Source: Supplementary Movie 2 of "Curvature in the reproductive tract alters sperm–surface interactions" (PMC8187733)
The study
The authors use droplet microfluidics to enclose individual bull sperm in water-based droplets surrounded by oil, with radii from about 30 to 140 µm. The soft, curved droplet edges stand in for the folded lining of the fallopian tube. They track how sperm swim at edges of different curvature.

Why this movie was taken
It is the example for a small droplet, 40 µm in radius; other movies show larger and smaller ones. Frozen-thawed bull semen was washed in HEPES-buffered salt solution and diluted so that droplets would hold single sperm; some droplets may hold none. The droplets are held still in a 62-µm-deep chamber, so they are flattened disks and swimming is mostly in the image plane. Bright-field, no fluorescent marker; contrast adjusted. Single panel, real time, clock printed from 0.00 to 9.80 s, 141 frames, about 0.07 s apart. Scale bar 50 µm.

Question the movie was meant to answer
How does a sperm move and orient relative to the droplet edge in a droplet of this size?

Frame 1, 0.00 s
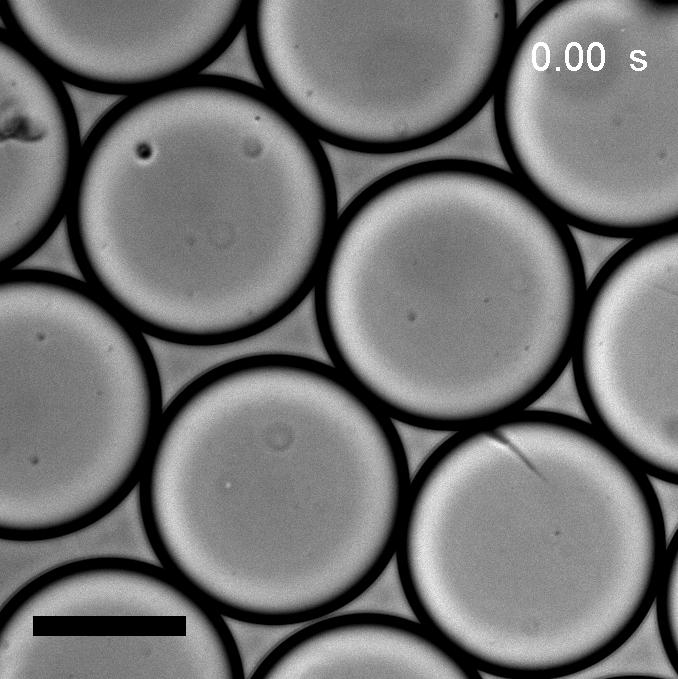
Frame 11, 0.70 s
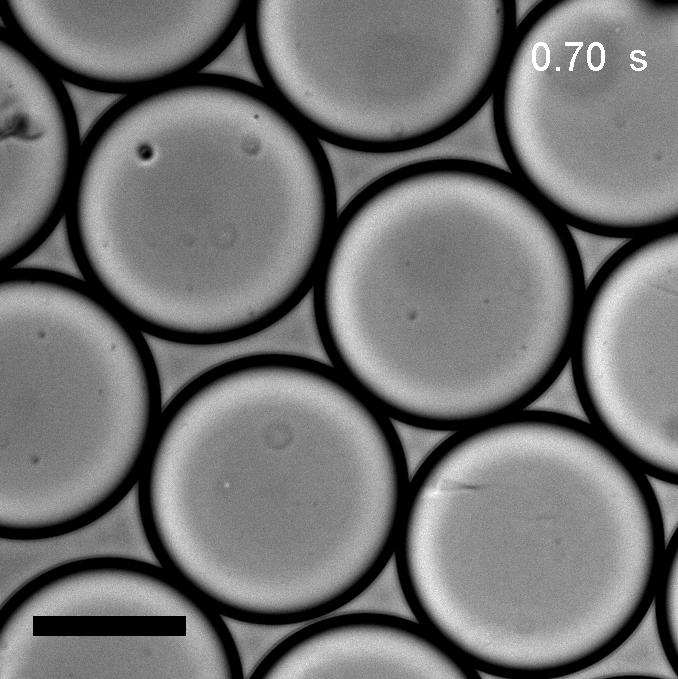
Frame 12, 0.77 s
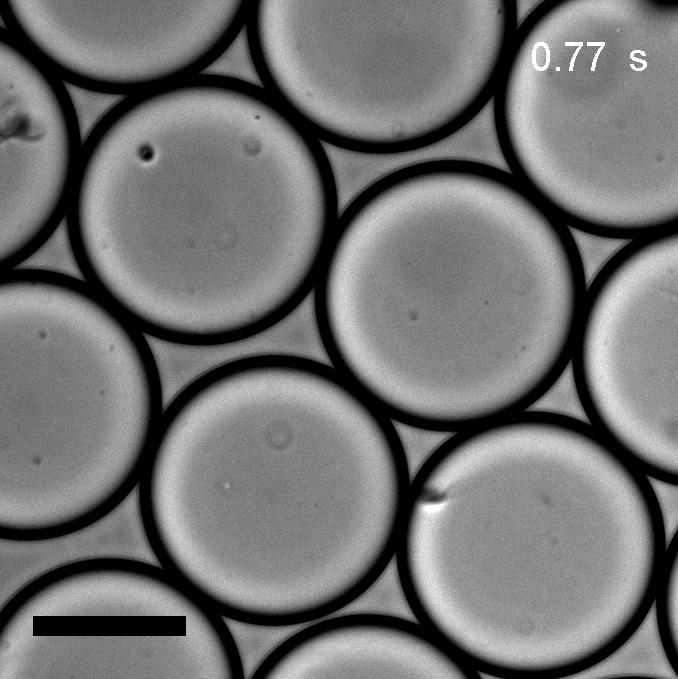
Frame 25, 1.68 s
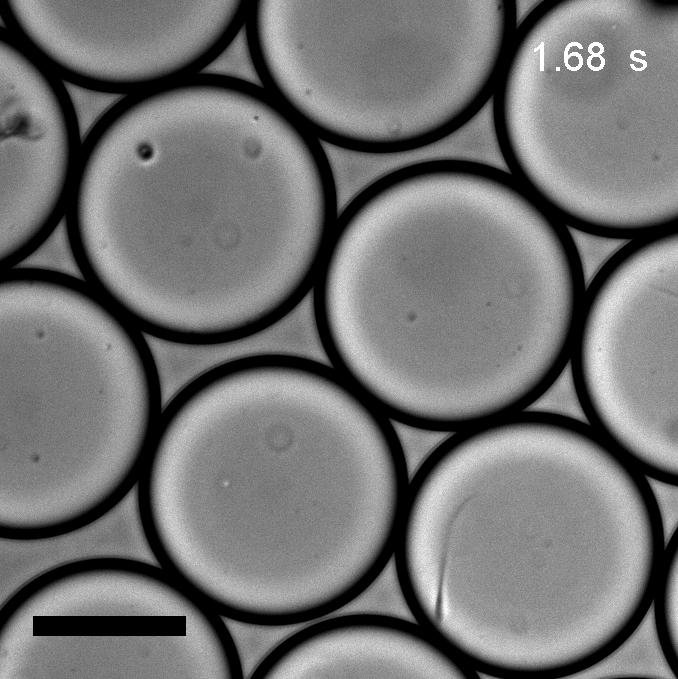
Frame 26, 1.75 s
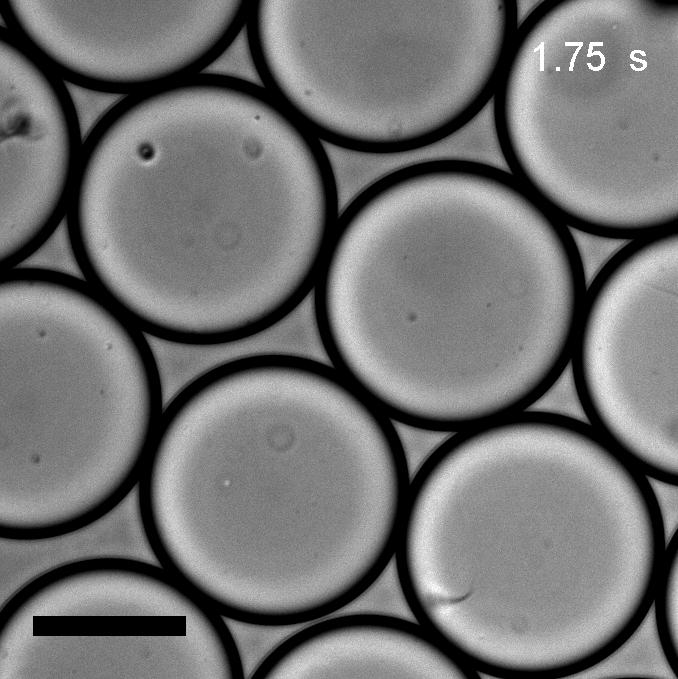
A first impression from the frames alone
Stable capture with the head turned into the wall and the tail crossing the interior like a chord. For about 1.5 circuits the head remains at the edge with a lasting mean lean of about 27° from the perpendicular, and the tail reaches inward (3.01, 4.76, 6.44 and 7.56 s). Swimming along surfaces is the usual picture for sperm; here near-parallel postures last only single frames. Inference: when the wall curves within one body length, the beat-averaged body follows a chord, so thrust holds the head outward. In a folded oviduct, such a posture could keep the head in contact with lining pockets, but the movie does not test that.

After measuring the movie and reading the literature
Sperm in a tiny droplet pushes wall head-first
In one droplet about as wide as one sperm is long, a bull sperm circled with its head pressed steeply into the wall and its tail trailing inside, which is the main result the source paper already reports and measures.

What could not be tested comes first. The movies give one cell per droplet size. Contact of the tail end with the wall, outward thrust, and scaling by each cell's length remain untested here.

A bull sperm is about 70 µm long, and this droplet is about 80 µm across. A swimmer that normally slides along a surface cannot lie flat against a wall that bends within its own body length. In this one cell the head presses steeply into the wall, the tail trails through the interior, and the cell circles.

That observation holds. The head is tracked at the rim in 141 of 141 frames through 1.53 one-way circuits. In the 105 frames with a readable direction, the lean averages 26-27° from the perpendicular, median 30°, with the tail trailing in 86%; a stricter set of 54 gives 35°. Near-parallel readings, about 12%, come in runs of at most two frames. Synthetic tails were recovered within about 3°.

Some results weaken the chord picture. Eleven traces with a clear interior tip average 27°, but all 31 long traces average 10.5° with a spread of 42°, because 20 may be joined to the rim. The clear tips stop 15-26 µm short of the wall.

Larger droplets give a contrast: median lean 62° at 73 µm and 76° at 110 µm. Those angles, 28° and 14° from the tangent, lie below the published means of 38° and 33°, so I rely only on their order. In a 35-µm droplet the cell points nearly straight at the wall, judged by eye. By my arithmetic chord geometry implies effective body lengths of 69, 65 and 51 µm; the last does not match.

None of this is new. The finding restates the headline of the source paper, for which this movie is the example. The paper names the posture the attacking mode and gives 69±3° from the tangent in 45 cells, falling to about 32° by 100 µm. It reports attack for 100% of the track and no crossover to parallel swimming, shows each cell, fits a chord-type model with beat amplitude, repeats the test in microchannels, and discusses contact with the oviduct lining. This cell, at 60-63° from the tangent, sits near the lower end of the published group.

What is left is scaling by each cell's own length, which the published formula implies. This is an independent check of a reported result, of low interest as a discovery.

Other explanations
1. Hydrodynamic wall attraction and extra drag near the wall, rather than tail contact (about 50% as a contributor). For: the paper lists it beside steric contact; clearly seen tips do not touch. Against: nothing here separates it from contact, and chord geometry already gives the size of the lean in this droplet.
2. An active change of beat, the paper's smaller wave amplitude in small droplets (about 30% as a contributor; alone under 10%). For: 7.2 µm in 39-µm droplets against 20.9 µm in 131-µm droplets (Fig. 5b). Against: the fixed-amplitude model gives nearly the same trend.
3. Head stuck to the wall (under 3%). Against: 1.53 steady circuits.
4. Measurement artefact, parallel tails hidden by the dark rim (under 10%). For: 36 of 141 frames gave no usable direction, and my angles in large droplets differ from the published means. Against: synthetic 85° tails are recovered, and large droplets do read as near-parallel.
5. Peculiarity of this cell (under 5%). Against: all 45 published cells in 36-40 µm droplets average between about 61° and 75° from the tangent (Supplementary Fig. 5).

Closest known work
PMC8187733 (source paper, opened): the nearest known result. Same posture, same movie, same dependence on radius, same geometric explanation. Left over: scaling by each cell's own length, which was tested neither there, as far as I read, nor here.
PMC4876399 (opened, passages only): bull sperm in microchannels keep to corners and walls. Same theme of boundary following; the passages I read report position, not body angle at a curved wall.
PMC4448824 (search abstract only): modelled sperm scattering at a backstep. Related mechanics, not concave droplets.

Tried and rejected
- Direction 25 µm behind the head: spread about 55°, faint tails lose to noise.
- Direction 7 µm behind the head: mean 22°, median 29°, sd 44° in the main movie, and sd 65-86° in the larger droplets, so not used.
- First cross-movie script returned nothing; rerun on crops.
- Automatic tail-tip tracing: 20 of 31 long traces not trusted. This leaves tail contact untested.
- Slowing from 61 to 52°/s between halves: one cell, one movie, not pursued.

